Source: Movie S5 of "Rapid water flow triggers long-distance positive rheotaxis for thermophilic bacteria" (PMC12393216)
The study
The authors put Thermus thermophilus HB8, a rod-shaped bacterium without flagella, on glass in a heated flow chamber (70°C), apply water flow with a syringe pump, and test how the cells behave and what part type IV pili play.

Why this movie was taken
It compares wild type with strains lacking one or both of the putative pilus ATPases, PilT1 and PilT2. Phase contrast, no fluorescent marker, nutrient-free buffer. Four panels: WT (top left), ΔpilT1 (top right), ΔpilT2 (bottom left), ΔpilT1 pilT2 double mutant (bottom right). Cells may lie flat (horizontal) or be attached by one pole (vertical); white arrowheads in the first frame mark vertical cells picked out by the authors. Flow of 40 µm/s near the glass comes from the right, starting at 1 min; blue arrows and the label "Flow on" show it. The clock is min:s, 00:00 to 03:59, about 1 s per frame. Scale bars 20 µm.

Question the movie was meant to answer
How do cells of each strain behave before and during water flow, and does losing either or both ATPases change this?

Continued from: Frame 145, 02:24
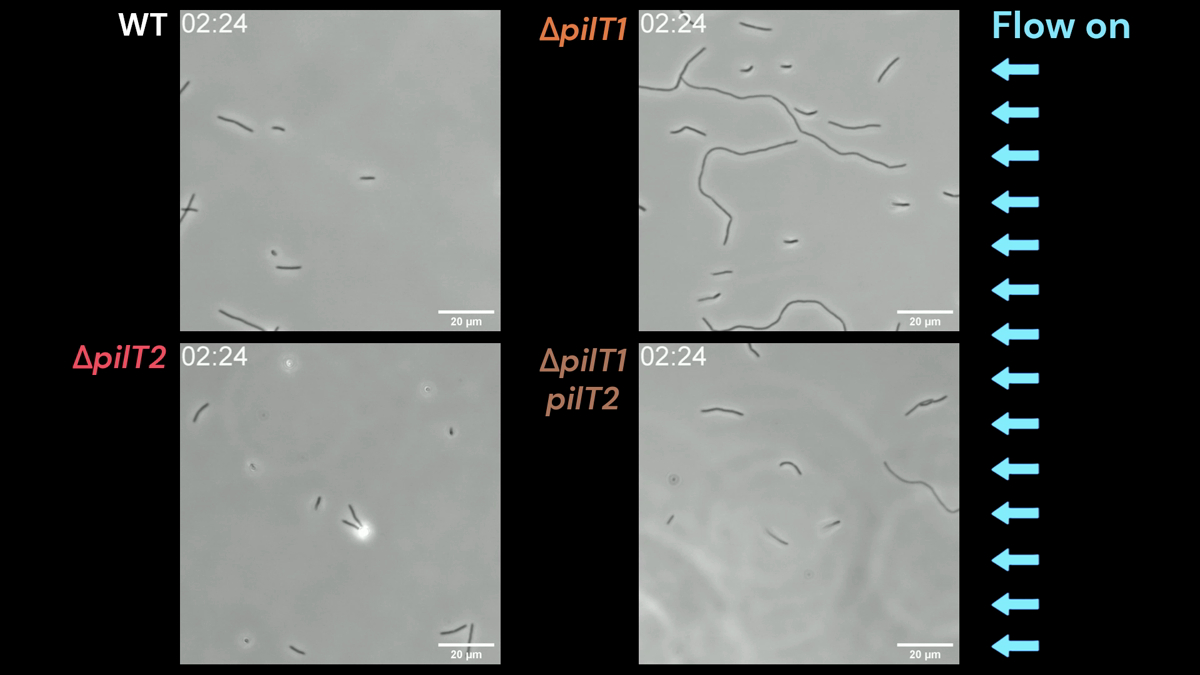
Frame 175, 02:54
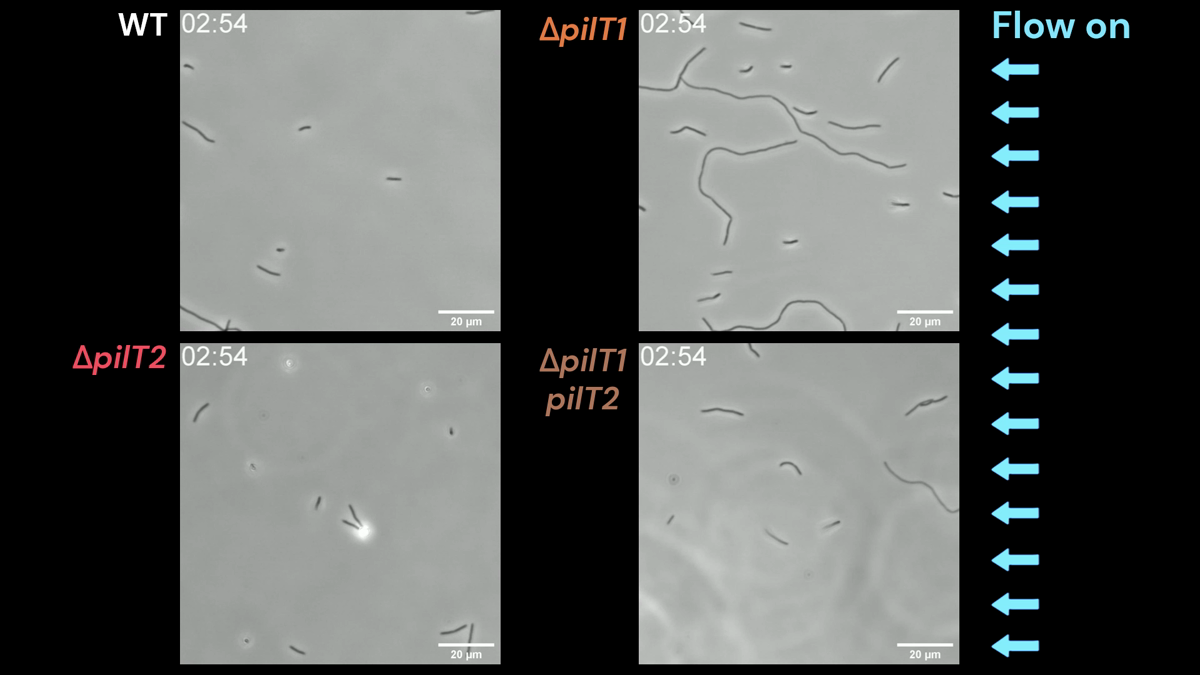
Opposite travel in the wild type is sustained, and most cells now differ by length as well as by direction. The central cell and the one that passed the upper rod, each about 5 µm long in the image, both gain roughly 9 µm upstream. The central cell repeatedly swings between oblique and flow-aligned while progressing. That fits one upstream-gripping pole whose pili re-grip at changing angles, with drag swinging the trailing body back.

The upper rod, about 14 µm long, and the long rod near the lower edge each go about 13 µm downstream. An intermediate rod, about 9 µm long, begins aligned with the flow, turns oblique and moves about 7 µm downstream. The small cell beside it stands and tilts, ending about 2 µm upstream as they separate. Longer bodies may catch more drag and carry opposing polar pili, although posture differs too. A 6 µm rod at the downstream edge lies crosswise for most of this time, losing no ground, then lifts at 02:52–02:54 and pivots.

Mutant cells have not travelled after nearly two minutes of flow, several times longer than the wild type needed to sort.

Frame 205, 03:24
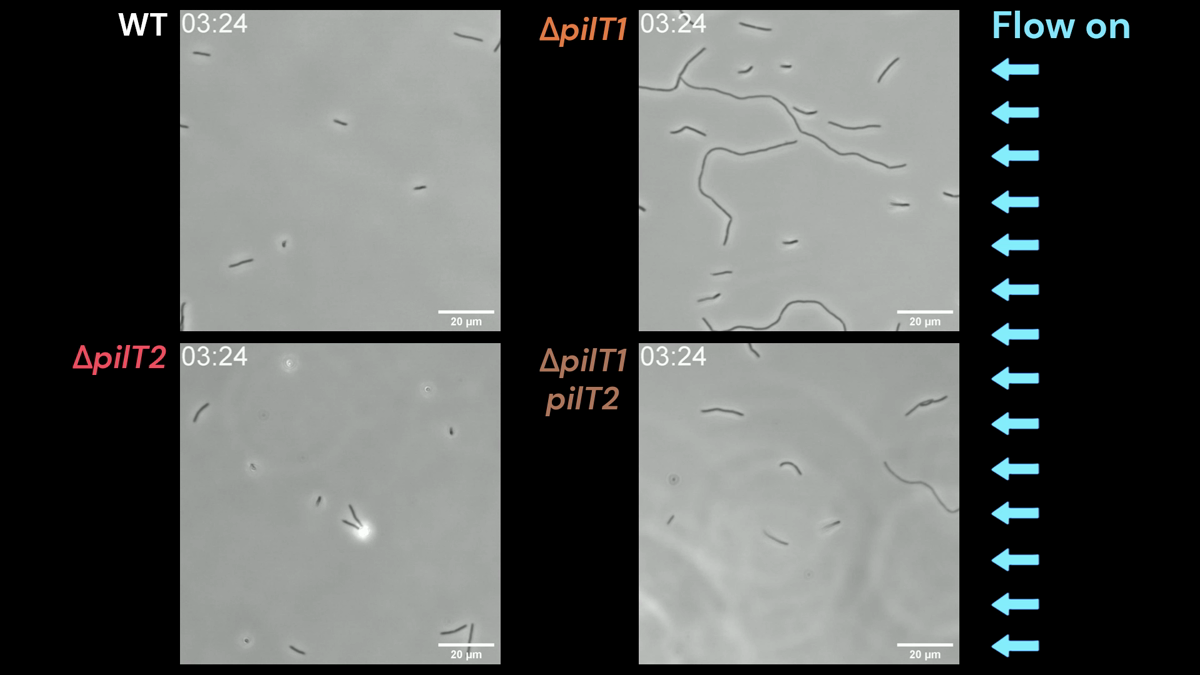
Wild-type cells keep their opposite headings, and upright posture now looks separable from upstream travel. The central short cell gains about 9–10 µm upstream and its companion about 13 µm, both low and elongated and repeatedly changing angle. That fits continued re-gripping by pili at an upstream pole. The 6 µm rod near the downstream edge, having lifted and swung toward the flow axis, now advances roughly 5 µm upstream. A rod of about that length crept downstream to this edge earlier and briefly slipped out of view, probably the same cell, so length alone would not fix direction.

By contrast, the small haloed cell stays mostly foreshortened from about 03:04 yet gains only 1–2 µm. Standing therefore does not guarantee upstream progress; pulls in changing directions may cancel, or drag may offset them.

The intermediate rod swings through flow alignment to the opposite slant while moving about 10 µm downstream at 0.3 µm/s, suggesting continuous pilus turnover. A trailing filament end frees itself around 03:20–03:21 and flicks across the flow as the tangle at the edge leaves, perhaps because an anchor released.

Most mutant cells remain fixed, but the marked ΔpilT2 cell shortens abruptly at 03:17, rising against the drag while its upper pole holds. A cell without PilT2 can still lift itself, probably by PilT1-driven retraction.

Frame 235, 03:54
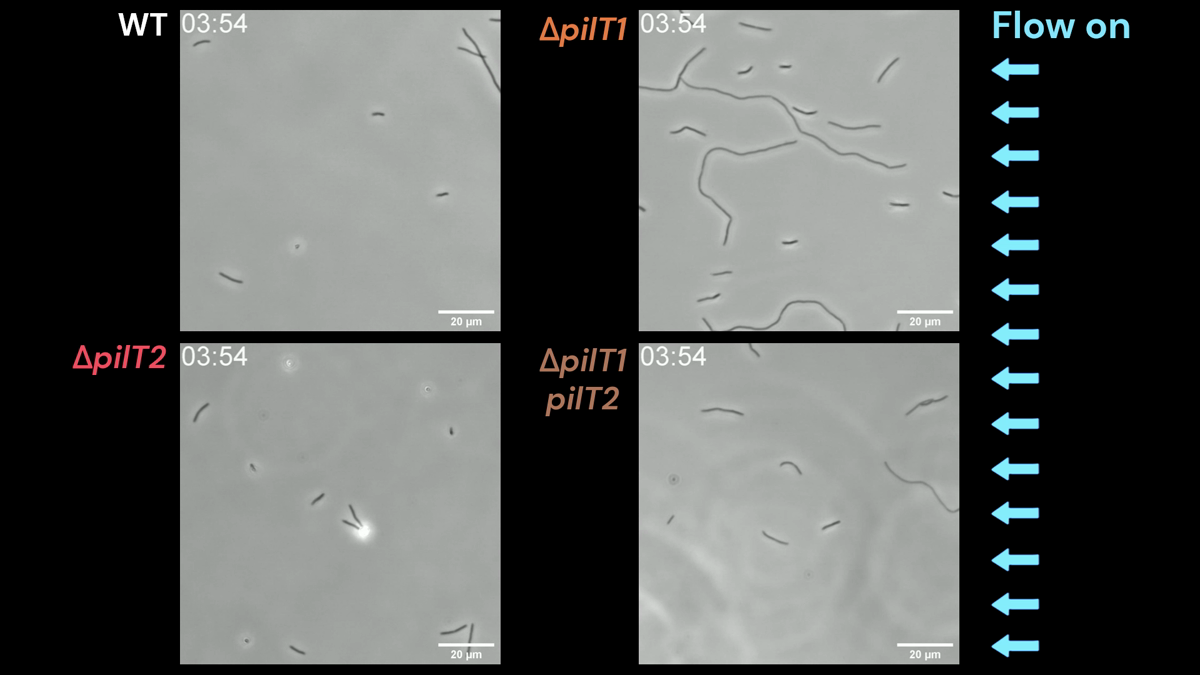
Wild-type cells keep the same split, but travel is uneven, as expected if pili keep trading grips. The central short cell advances about 8 µm upstream and its companion about 13 µm, both low and repeatedly swinging across the flow axis. The small cell, nearly stalled before, now gains about 5 µm upstream, stepping most clearly as it lowers from a foreshortened to a flatter posture around 03:34–03:39, then stands again by 03:54. Changing posture may let its pili reach new upstream grips.

The intermediate rod holds its ground for about 10 s, moves roughly 5 µm downstream while rotating, then shifts mainly across the flow. Its travel is thus intermittent, perhaps as anchors hold and release. A long filamentous cell enters from the upstream edge and meets another rod, again fitting downstream travel of long bodies.

The marked ΔpilT2 cell is now clearly active. It lowers and swings nearly 30° toward the flow axis, lifts again at 03:46–03:49, then lies down with its leading pole about 1.4 µm farther upstream and 1 µm across the flow. Drag could lower it but not lift it or move it upstream, so pilus retraction probably persists without PilT2, though far weaker or rarer than in the wild type. ΔpilT1 and double-mutant cells do not travel.

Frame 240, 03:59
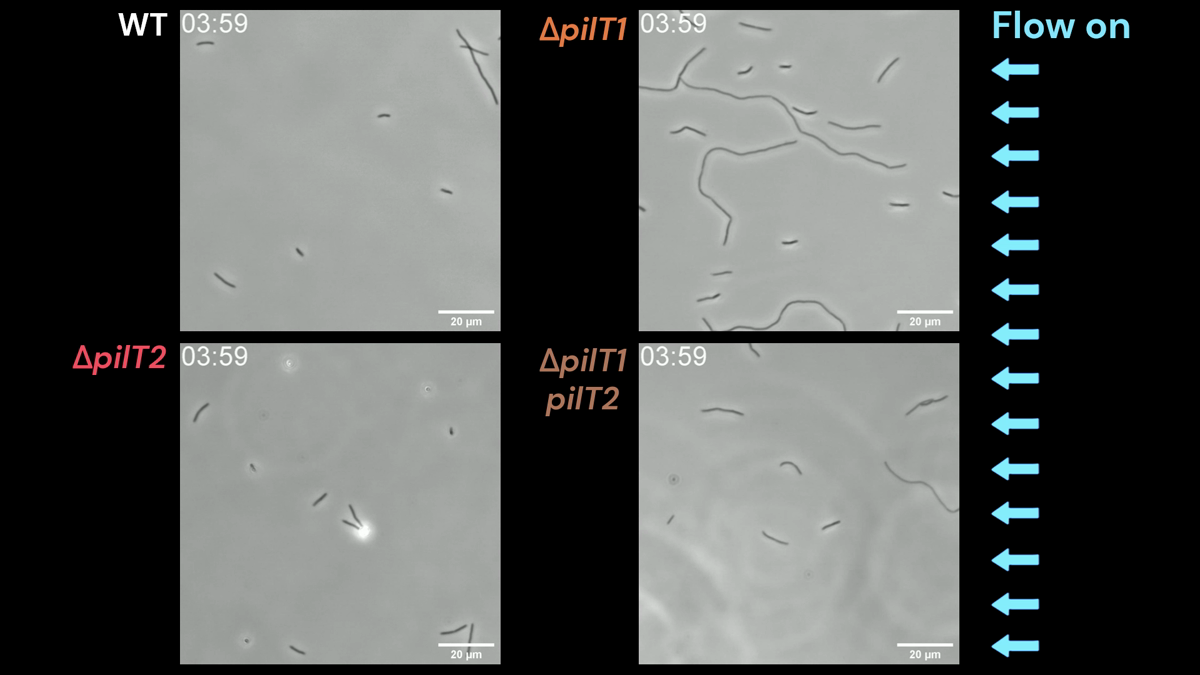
Wild-type cells keep their split to the end, and the central short cell now shows how it steers. Between 03:56 and 03:58 its downstream end swings about 5 µm across the flow while its upstream end shifts about 1 µm. This supports pili gripping at the upstream pole. Drag alone should stop the swing near the flow axis, so the overshoot to the opposite slant probably reflects a changed or off-axis pull. This cell gains about 1–2 µm upstream, its companion about 2 µm. The small cell alternates between foreshortened and flatter, moving mainly across the flow.

The intermediate rod slips about 2 µm downstream, and the filament advances far enough for its trailing end to enter the field.

The marked ΔpilT2 cell shortens at 03:57 and extends again, its leading pole gaining nearly another micrometre upstream, more than 2 µm since 03:17. This one cell shows that PilT2 is not strictly needed for posture change or a small upstream advance, though its neighbours stay put. ΔpilT1 and double-mutant cells show no travel after three minutes of flow, only passive-looking flattening, so PilT1 appears the more essential ATPase here. Pilus number and retraction were not imaged, so failed retraction remains an inference, and each strain has one field.

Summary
*Thermus* rods probably move by extending type IV pili, gripping glass and retracting, with pili gripping at one or both poles. In still buffer (00:00–01:00), wild-type cells crawl, pivot and switch between standing and lying, with no common heading. When flow starts, cells stay attached and headings remain mixed for several seconds. By 01:21–01:54, two kinds of travel emerge. Short, repeatedly tilting cells step upstream at about 0.3–0.4 µm/s, which drag cannot drive, so retraction toward upstream grips is the likely motor. Flat rods move downstream, often crosswise, at roughly 0.3–0.4 µm/s, far slower than the water; pilus turnover probably releases anchors while drag sets direction. One rod runs downstream flat, stands at 01:13–01:15, then works upstream. Both kinds of travel persist to 03:59, although upstream cells later often lie low and swing around an upstream pole. Mutant cells mostly stay put. Tilted ΔpilT1 and double-mutant cells flatten in place when flow begins, probably passively. One ΔpilT2 cell lifts, swings and gains about 2 µm upstream after 03:17.

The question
Partly answered. Wild-type cells move without common direction before flow, then mostly split into upstream short, tilting cells and downstream flat rods (compare 01:24, 02:54 and 03:59). ΔpilT1 and double-mutant cells show no travel in either period. ΔpilT2 cells are also nearly immobile, but not inert: one tips and re-stands at 00:50–00:55 without flow, and the marked cell shifts upstream late (03:17–03:59). Losing PilT1, alone or with PilT2, therefore abolishes travel in these fields, whereas losing PilT2 leaves a trace of posture change and upstream movement. A review by workers in this field calls PilT1 the primary ATPase and attributes flapping of upright cells to both [PMC12024867]. Attachment and upright posture do not strictly require either. The mechanism is not shown: pili and retraction are invisible, there is one field per strain and no complementation.

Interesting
1. Posture or gripping pole may matter more than body length. Rods of 9–14 µm and longer went downstream and 5 µm cells mostly upstream, but one 5.5 µm rod went about 10 µm downstream flat, stood, then went upstream, and a 6 µm rod at the downstream edge probably did likewise. Fairly sure of the first cell, less of the second because it left view. Test: measure tilt in 3D while tracking many cells, and lengthen cells with a division inhibitor.

2. A ΔpilT2 cell rises against the flow at 03:17 and 03:46–03:49 and its leading pole advances about 2 µm, while tilted ΔpilT1 and double-mutant cells only flatten. PilT1 may retract pili alone, with PilT2 making cells re-grip often enough to travel. Sure of the movement, unsure of the generality: it is one cell. Test: score many upright cells per strain for longer, with complementation.

3. A short upstream cell swings its downstream end about 5 µm past the flow axis (03:56–03:58) while its upstream pole barely shifts. Alternating off-axis pilus grips could steer it. Fairly sure of the swing, less of the cause. Test: label pili and image faster, with force measurements.

